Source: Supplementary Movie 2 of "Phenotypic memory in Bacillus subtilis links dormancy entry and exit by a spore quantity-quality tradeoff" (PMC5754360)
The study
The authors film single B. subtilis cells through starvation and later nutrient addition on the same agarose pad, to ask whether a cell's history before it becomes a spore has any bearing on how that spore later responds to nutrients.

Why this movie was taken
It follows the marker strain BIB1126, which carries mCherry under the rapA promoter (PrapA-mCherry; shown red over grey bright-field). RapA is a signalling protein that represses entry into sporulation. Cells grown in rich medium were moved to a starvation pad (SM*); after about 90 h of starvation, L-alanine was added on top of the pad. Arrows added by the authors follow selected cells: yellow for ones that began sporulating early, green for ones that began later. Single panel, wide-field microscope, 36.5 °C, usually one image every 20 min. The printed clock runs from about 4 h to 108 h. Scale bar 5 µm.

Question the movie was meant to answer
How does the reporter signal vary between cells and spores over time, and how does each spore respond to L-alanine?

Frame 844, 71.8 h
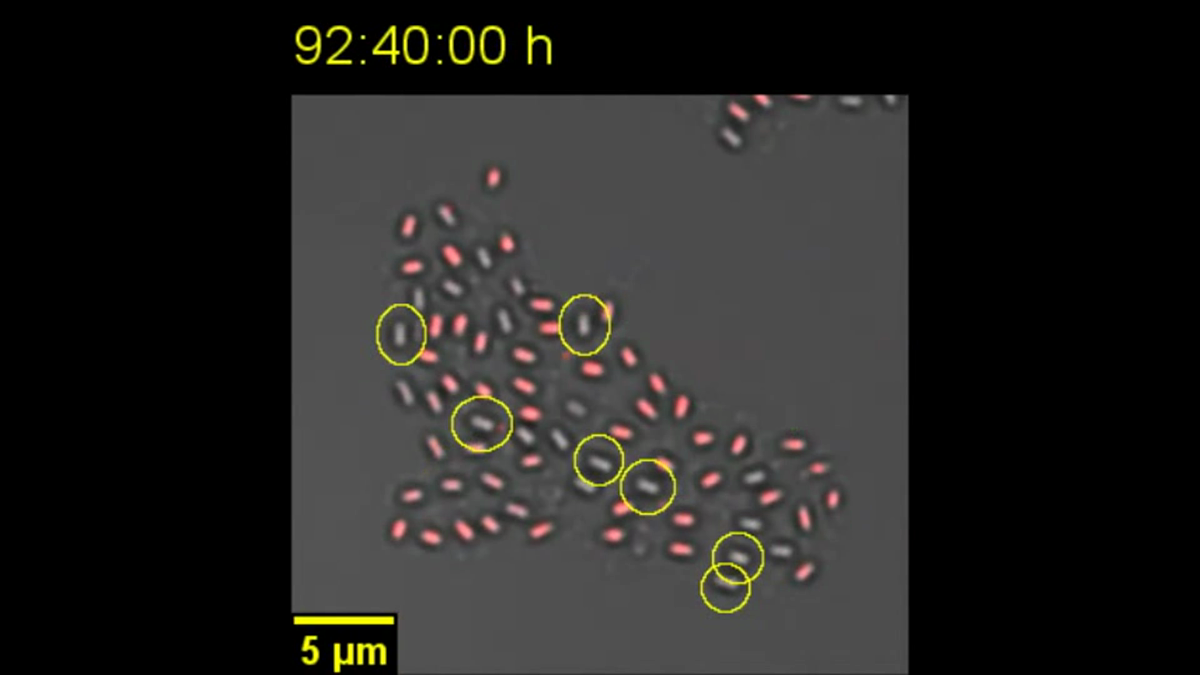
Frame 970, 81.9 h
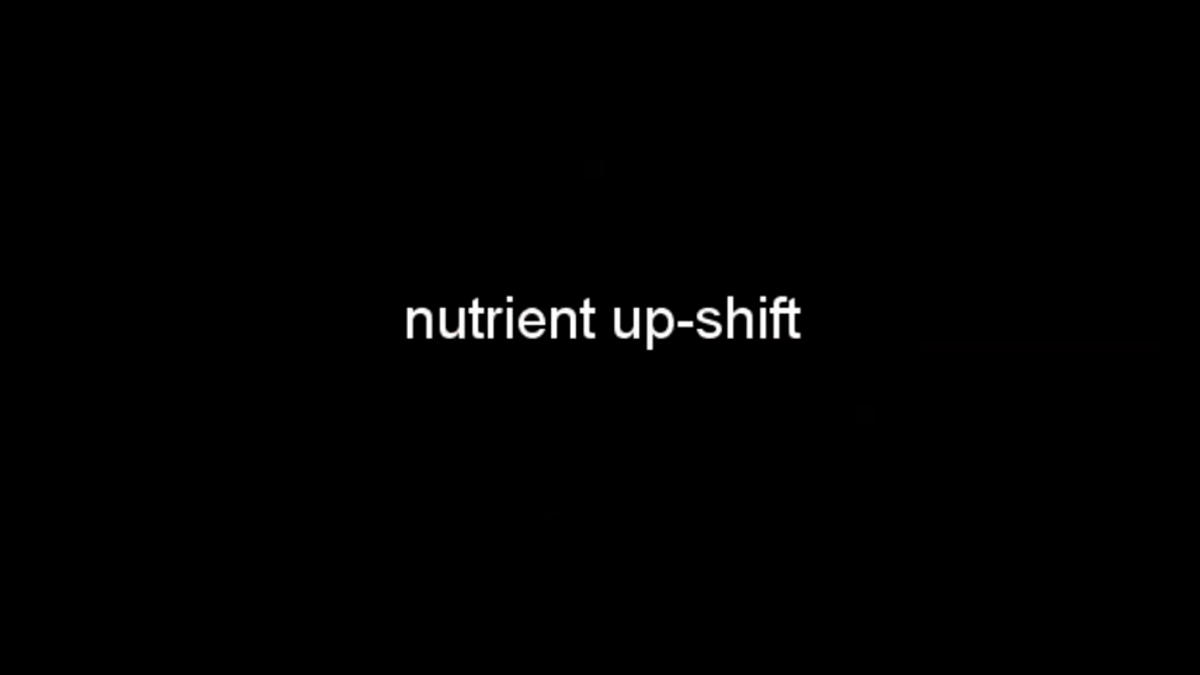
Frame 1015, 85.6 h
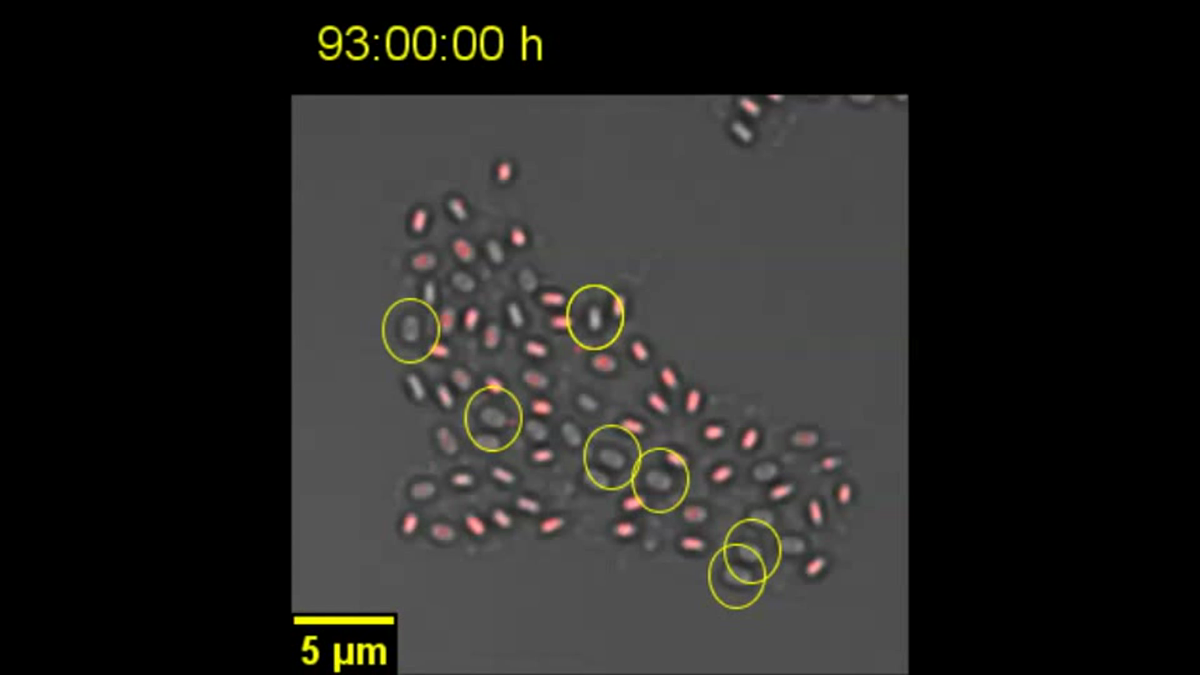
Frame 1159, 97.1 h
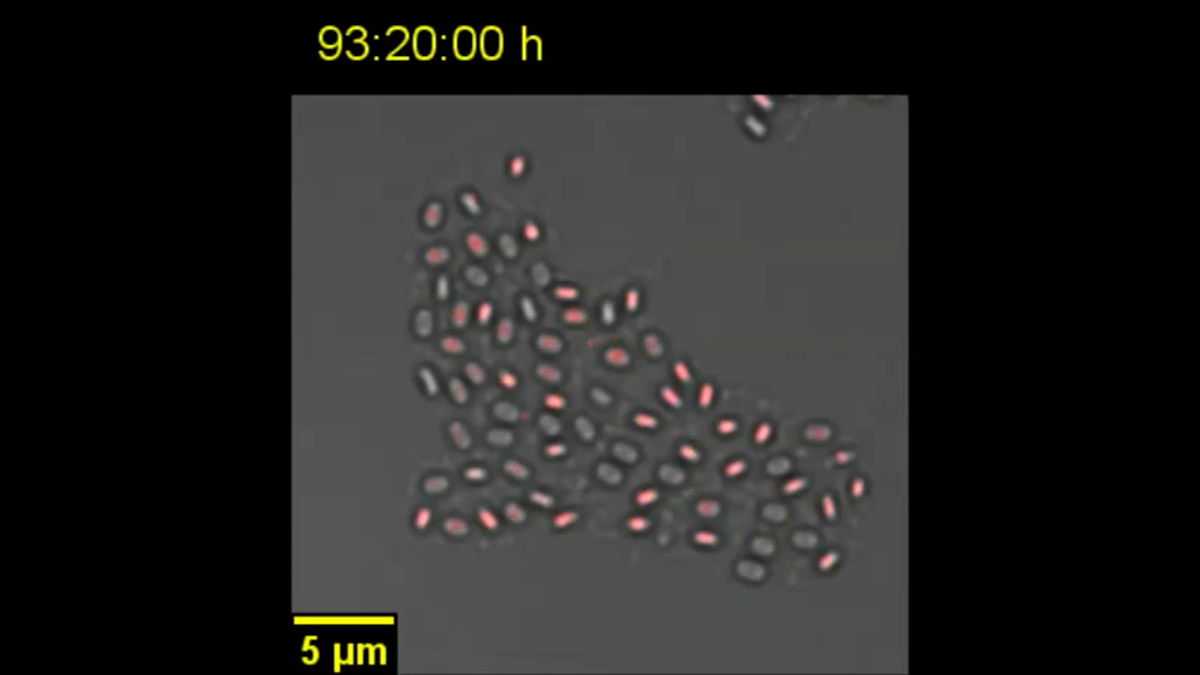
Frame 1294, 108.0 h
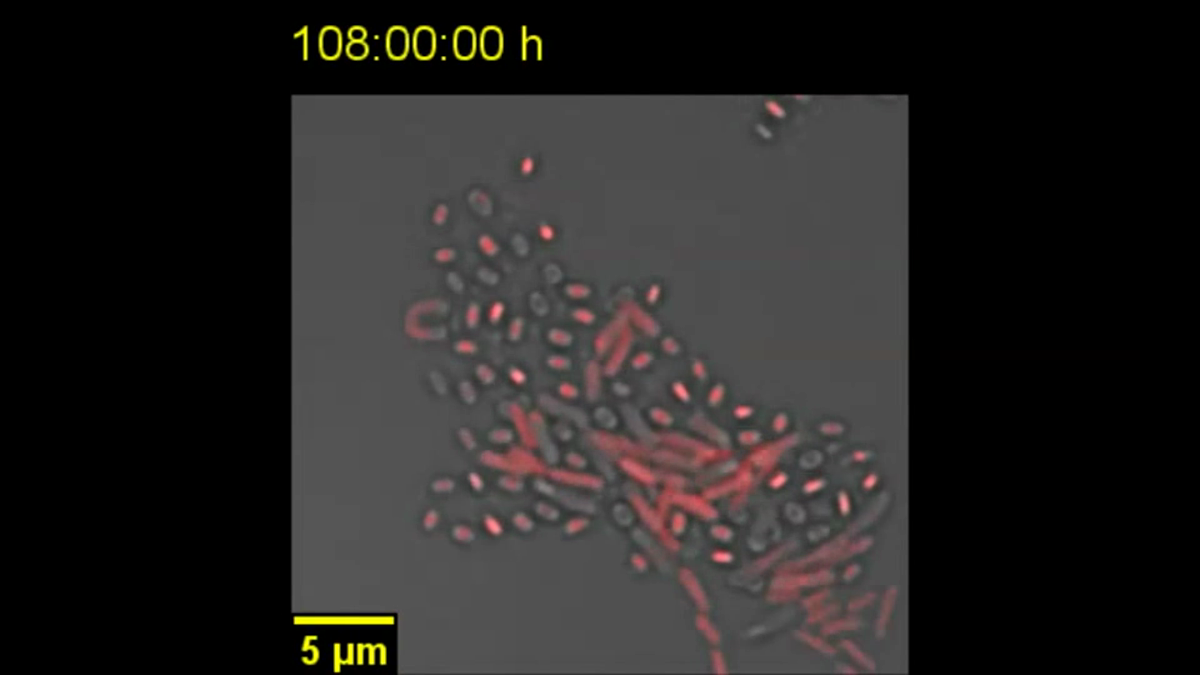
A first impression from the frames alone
History goes with a germination delay but with failure at outgrowth. Seen: about 15 of 19 refractile low-mCherry spores but only 13 of 51 mCherry-bearing ones had germinated by 93:00. About 37 of the 51 had germinated by 108:00. Rods came only from the seven low-mCherry spores circled before the up-shift, and no tinted spore visibly grew out. The two steps therefore relate to history differently: a quantitative lag at germination and a near all-or-none outcome at outgrowth. About 13 low-mCherry spores also germinated and stalled, so a second factor is needed. Inference: early spores may carry a limiting resource for first metabolism, such as alanine dehydrogenase, which related work proposes. This movie does not report it.

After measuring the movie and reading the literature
Late-formed spores wake slowly, then never grow
In one filmed colony given L-alanine, 7 of 20 early-type spores grew out but none of 51 late-type spores visibly did, although about 38 of those 51 germinated; this is the published result of the paper the film comes from.

What could not be tested comes first. This movie is one colony, Ald was not imaged in it, and I used mCherry in place of tracked sporulation time (validated in Fig. 5d). The cause therefore rests on the paper's other experiments.

The first reader saw two history effects after L-alanine: slower germination and near-absolute failure at outgrowth. Both are in the pixels. I segmented 20 low-mCherry and 51 tinted spores. Germinated at 93:20 were 16 of 20 low and 22 of 51 tinted; at 95:20, 20 of 20 and 32 of 51; at 108 h, 20 of 20 and about 38 of 51. One intermediate frame, 94:20, falls just short of significance (17 of 20 vs 30 of 51, p=0.051), and counts carry an uncertainty of one or two. Close-ups of the seven circled spores show six clear rods and a seventh, spore 73, that swells and bends only near the end. No tinted spore visibly grew (0 of 51), although crowding at the centre after 105 h limits that check. Among spores germinated by 97 h, 7 of 20 low and 0 of 34 tinted grew out (p=4e-4).

The two steps separate within this colony. Twenty-two tinted spores germinated by 93:20 and stalled for about 15 h, while one circled low spore germinated about two hours late and still grew. Germination time did not distinguish growers from stallers among low spores, with little power (7 vs 13). Thirteen low spores stalled too, so early formation is not enough.

The paper already reports this. It plots the lag (Fig. 3), separates the two steps by a second stimulus (Fig. 4), and shows what appears to be this colony with the same circles (Fig. 5b). The movie legend says that all outgrowers were weakly fluorescent. Its mechanism is the one the reader inferred: Ald is higher in early spores, and adding it to late progenitors restores outgrowth without altering germination. A later paper repeats the history effect and treats Ald as one of several determinants. Failure is not universal: some late spores revive in LB and in liquid-made preparations.

The last possible novelty, late spores that never germinate (13-14 of 51), shrinks too, since Supplementary Figs 1 and 6 plot late spores somewhat below early ones.

Verdict: correct observation, correct inference, already published by the source. Interest as a new finding is low.

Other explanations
1. Late germination merely pushes outgrowth past the film. For: tinted spores germinate later, and two circled low spores (14, 18) became rods only at about 106-107 h, so a few late growers could be cut off. Against: 22 of 51 tinted had germinated by 93:20 and had about 15 h with no outgrowth; spore 14 germinated at about 95:00 and grew; Fig. 4 separates the steps. About 7%.
2. mCherry or RapA itself blocks outgrowth. Against: the pattern holds in BIB1019, which has no rapA reporter (Fig. 2), and tinted Ald-induced spores grow (Suppl. Fig. 5). Under 3%.
3. Position in the colony. Against: growers are at centre and edges; not tested statistically here. About 3%.
4. Late spores are immature. Against: difference persists to 120 days (Fig. 6c). Under 3%.
5. Scoring artefact (focus, red overlay, circles). Against: blue/green scoring, bimodal values, similar starting brightness (77 vs 72), and the 93:20 frame has no circles. Under 3% for the contrast, though single counts are uncertain by one or two.
6. Germinant-receptor differences behind the lag: cited generally in the paper's introduction, not tested here; open.

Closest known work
PMC5754360 (source; opened, not every Methods page): same result, same strain, apparently the same colony, plus the mechanism. PMC7784978 (opened, passages): same group, ISME J 2020; repeats early-over-late revival with PrapA-mCherry in two natural isolates and calls Ald one of presumably several quality determinants for L-alanine outgrowth; differs in its focus on fitness. PMC3607599 (not opened, abstract opening): single-spore variability in germination and outgrowth; history not mentioned in the opening. PMC3994143 (not opened, abstract opening): superdormant spores and germination proteins. Left as new: nothing of substance; only my per-spore numbers for this one colony, including that germination time did not separate growers from stallers (7 vs 13, low power).

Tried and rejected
The first brightness score at 93:00 was inflated by yellow circles (spores 44, 52, 64, 73, 75); redone with the minimum of green and blue, and the circle-free 93:20 frame used. First tracking script failed on a library argument. Germination time as predictor of outgrowth among low spores: none (p=0.53). Graded mCherry as predictor of germination among tinted spores: none (p=0.24, 0.49), though the display may compress red. Automated bright-spore counts in Movie 5 counted germinated spores too and were discarded. My earlier wording that rods come from "about six" circled spores was rechecked in close-ups: six clear rods, the seventh lobed and elongating late. My earlier claim that incomplete late germination was not plotted was wrong: Suppl. Figs 1 and 6 plot it. Not run: per-spore forespore time, per-spore tracking in other movies, rescue in rich medium (needs a new experiment).

